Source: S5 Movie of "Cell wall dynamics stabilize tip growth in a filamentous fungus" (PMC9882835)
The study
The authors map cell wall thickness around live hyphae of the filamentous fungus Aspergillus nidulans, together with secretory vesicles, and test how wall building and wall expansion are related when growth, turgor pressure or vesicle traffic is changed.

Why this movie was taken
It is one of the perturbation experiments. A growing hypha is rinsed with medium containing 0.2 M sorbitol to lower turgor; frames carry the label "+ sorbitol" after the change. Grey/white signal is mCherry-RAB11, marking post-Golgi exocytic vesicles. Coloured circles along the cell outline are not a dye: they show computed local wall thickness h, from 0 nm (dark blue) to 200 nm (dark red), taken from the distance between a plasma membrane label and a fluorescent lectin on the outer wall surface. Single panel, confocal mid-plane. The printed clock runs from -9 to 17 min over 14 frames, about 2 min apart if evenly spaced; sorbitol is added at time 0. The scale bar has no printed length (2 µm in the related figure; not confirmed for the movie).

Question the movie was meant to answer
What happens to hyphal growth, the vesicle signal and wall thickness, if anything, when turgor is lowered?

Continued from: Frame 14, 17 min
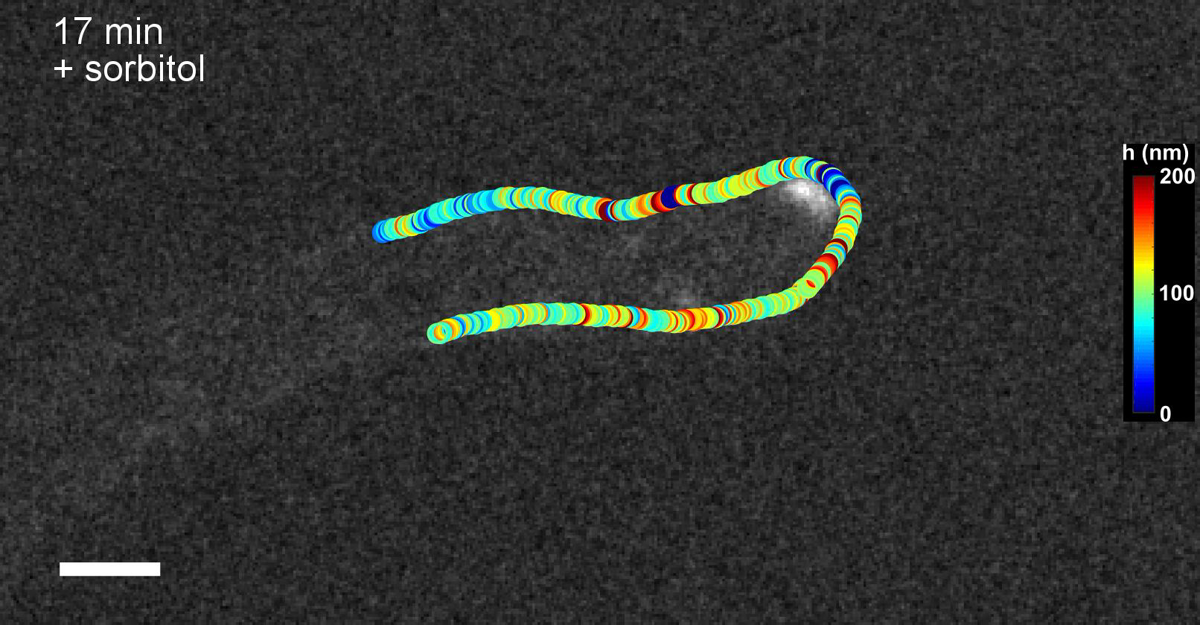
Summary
The hypha grows by sending RAB11 exocytic vesicles to its apex, where fusion is known to add membrane and wall-building enzymes while turgor stretches the new wall. From -9 to -1 min the tip advanced about 1.6 scale bars with its vesicle pool, partly by sliding of the whole cell, and the dome wall was usually thinner than the flanks, though it fluctuated. The pool broadened and brightened at -5 min and was back to its starting level at -1 min. By one minute after sorbitol the cell was about 7% narrower, its vesicle pool had fallen sharply and its dome read about 25 nm thicker. From 1 to 11 min true extension nearly stopped; most apex movement was displacement or swelling. The pool almost vanished at 7–9 min. Width recovered between 5 and 11 min, vesicles formed an off-axis focus by 13 min with a first slight bulge, and extension was clear at 15 and 17 min, bending toward that focus, where the wall was thinnest. The order was width, then vesicles, then growth.

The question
Growth nearly stops after turgor is lowered (1–11 min), then resumes in a new direction (15–17 min). The vesicle pool falls below its whole pre-sorbitol range by 1 min, to less than half at 7–9 min, and recovers by 13 min, so bleaching is not the cause. Wall thickness changes little: the dome averages about 51–97 nm before sorbitol, 107–114 nm at 1–7 min, and about 90 nm at 9–11 min, with flanks near 105 nm. Very thin readings are common while the tip grows and scarce during the stall. Continued assembly without stretching should have added some 25 nm per minute, and in the study's benomyl and sarA6 movies the tip wall climbs to 150–200 nm as growth fails. The small, reversible rise here therefore supports assembly falling with expansion. The loss and return of width suggest that turgor dropped and was restored within about ten minutes. Turgor was not measured, a focus shift could mimic part of the width and thickness changes, and one hypha without a rinse-only control cannot separate sorbitol from handling.

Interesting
1. The restarting tip chose a new axis: vesicles regrouped off-centre at 13 min, with only a slight bulge there, before the obvious bend at 15–17 min. The pool stayed low even after width had returned, so polarity, not pressure alone, may have limited the restart. Causation is not shown, and the rinse bent the cell. Image polarisome or exocyst markers together with cell width during many sorbitol and rinse-only shifts.

2. During restart the dome wall became asymmetric, thinnest beside the vesicles and thicker on the slow side. Fresh material may locally soften the wall so that stretching exceeds insertion. Confidence is moderate to low, because label misalignment could mimic it. Swap label colours, and track surface beads to map local strain.

3. The notch lies close to where the tapered tip was at -9 min, ahead of a wider shoulder formed after the vesicle crescent at -5 min. Fluctuating delivery may be recorded permanently in cell width. Confidence is low from one event. Correlate apical RAB11 spread with later local diameter in many unperturbed hyphae.

